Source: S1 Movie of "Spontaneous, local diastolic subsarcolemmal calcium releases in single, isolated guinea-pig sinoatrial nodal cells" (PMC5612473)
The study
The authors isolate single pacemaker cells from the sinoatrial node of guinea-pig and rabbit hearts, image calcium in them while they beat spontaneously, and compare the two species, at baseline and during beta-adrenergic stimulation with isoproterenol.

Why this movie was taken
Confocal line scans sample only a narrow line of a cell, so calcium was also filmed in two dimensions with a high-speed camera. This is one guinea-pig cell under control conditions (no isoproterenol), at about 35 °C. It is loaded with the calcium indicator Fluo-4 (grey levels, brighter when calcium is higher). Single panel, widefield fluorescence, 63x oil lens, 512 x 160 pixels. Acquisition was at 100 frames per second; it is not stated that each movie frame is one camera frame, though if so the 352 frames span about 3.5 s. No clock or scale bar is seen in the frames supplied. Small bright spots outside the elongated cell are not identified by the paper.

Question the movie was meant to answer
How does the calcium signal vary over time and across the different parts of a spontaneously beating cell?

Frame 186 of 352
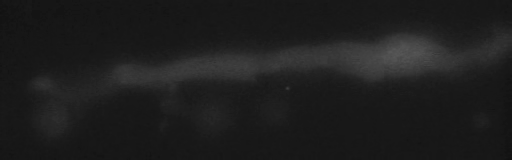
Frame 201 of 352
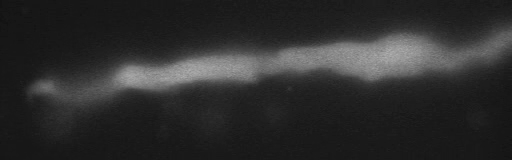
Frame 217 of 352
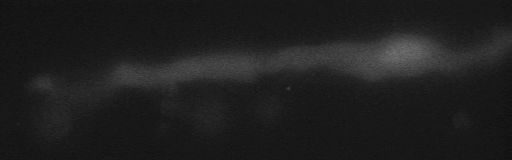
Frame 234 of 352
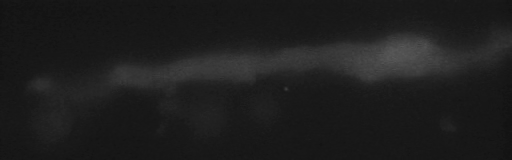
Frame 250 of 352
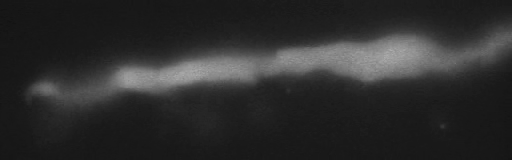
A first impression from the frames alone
One arm raises calcium for several frames before beats while the opposite arm trails. Frames 191, 241 and 341 show the nearer arm already bright while the far arm is near its lowest level. The frame-by-frame notes report the same order at the foot of all eight beats, with the arm brightening over several frames before each beat that has a full preceding interval (about 48, 95, 140, 187, 240, 291 and 338). Other sites change from beat to beat, so this is the most repeatable spatial feature. An action potential should cross one cell almost instantly, so the polarity more likely reflects uneven SR release, uneven exchanger or L-type density, or calcium arriving from the unseen continuation of the arm. If real, the cell has a fixed end where diastolic calcium starts. The cause is inference.

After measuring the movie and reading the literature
One arm of a pacemaker cell brightens first
In one beating guinea-pig pacemaker cell, one tapering arm gained calcium before the opposite arm in all 7 beats that could be tested, but it held the cell's very first local release in only 4 of 7, so this looks like known local calcium releases being commoner on one side and not like a fixed starting end.

The first reader saw correctly that one arm brightens before the other, but the data speak against a fixed end where each beat's calcium starts. A search of the whole cell found the first patch of release in that arm in 4 of 7 control beats and only 4 or 5 of 13 with isoproterenol; otherwise it began round the nucleus or mid-body.

What is seen is an arm-to-arm difference in one cell. With each part scaled to its own rest and peak, the right arm passed 10% of its rise before the left arm in 7 of 7 testable beats, by one to six frames. Just before the beat it had reached about 13% of its transient, against 2% in the left arm. The same measure in mid-diastole is near zero. Both arms then reach half their rise within about 5 ms, if a frame is 10 ms. The left arm is silent before the beat, not late in it.

Scattered light, in-plane motion and blur do not explain this. Movement in depth was not measured.

The pre-beat signal is patchy: spots appear at varying places, spread and merge into the beat, as local calcium releases do in related studies. I infer that such releases are common in the right arm and round the nucleus and rare at the left. This mechanism is untested: there is no voltage record and no ryanodine block. Inflow from the hidden arm is less likely. With isoproterenol more of the arm shows, and its outer part is late and weak, although two beats there do have outer patches. Thinness alone fails, because the left arm is thin too.

Does it last and does it generalise? In the same cell with isoproterenol the right-arm base was above the left arm in 13 of 13 beats, but the time lead at the original arm site was no longer clear (p 0.06 and 0.24), and the overall spatial match between recordings was not significant. The second cell shows no end difference in control (4 of 9 beats). The third shows a small one in control (6 of 6) that vanishes with isoproterenol (4 of 8). So a lasting difference is seen in one of three cells.

The source paper plots this cell, but with no control trace from either arm. It already says some places release preferentially and others not at all. The nearest outside paper, PMC5500000, displays such hot spots. What remains new is one counted example of a known unevenness, of modest interest.

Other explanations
1. Calcium arriving from the unseen part of the arm or an attached cell (about 8%). Against: most S1 onsets lie at x about 430-500 and spread both ways; in S2, with about 40 px more arm in view, the outer arm is late (10% at -1.6 frames; shoulder -2.7) and weaker (2.8 against 10%). For: beat 99 starts near the edge; one lower-threshold hit is at x 505; S2 beats 162 and 199 have patches at the outer arm. S2 is under ISO, so control is not fully tested.
2. Thin arm, high surface-to-volume, uniform release (about 7%). Against: the left arm is also thin yet nearly silent, as is the left body.
3. Focus or motion (about 3%). In-plane motion and blur excluded; depth motion untested.
4. Scattered light or normalisation (under 2%). Halo subtraction changes little; mid-diastole null is flat.
5. Uneven exchanger or L-type density: not testable here; could shape the same pattern.

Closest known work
Nearest outside the source: PMC5500000 (opened, passages). 2D LCR detection in rabbit and guinea-pig cells; LCRs travel as small waves and merge into the transient; a "Hot spots" display marks "locations of predominant LCR occurrences". Same phenomenon. Left as new: only the count that one arm precedes the other in 7 of 7 beats in one cell.

PMC5612473 (source, opened): preferred and silent locations, stochastic LCRs, same cell; no arm comparison.

PMC3695077 (opened, passages): rabbit, 2D calcium with voltage. LCRs appear "relatively synchronously in geographically diverse locations", then merge. A counterpoint to a fixed end.

PMC11592670 (opened, passages): uneven RyR cluster size and spacing strengthens release in models; a possible structural cause, no live arm map in passages read.

PMC13178966: abstract opening only. PMC9665107 (Bychkov 2020): tried, not available, so not compared.

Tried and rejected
- Fixed starting end: first-release search came out against it.
- Arm leads as a general rule: absent in S3 and S6, small in S5.
- My earlier count for S2 was wrong. By the 12-bin measure the peak is in the bins at x 372 or 411 (nuclear bulge or shoulder) in 10 of 13 beats; by registered regions the arm is strongest in 7 of 13 raw (6 base, 1 outer).
- In the finer S2 profile, 6 of 13 peaks fall at the left tip; probable tip motion, since pre-beat maps show almost nothing there, but not proved.
- Arm onset predicting cycle length: Spearman 0.02, n = 7, intervals only 47-50 frames; uninformative.
- S1-S2 profile match: not significant.
- S4 edge bin: midline leaves the cell, 150% of transient, discarded.
- First motion test failed on a library argument, rerun.

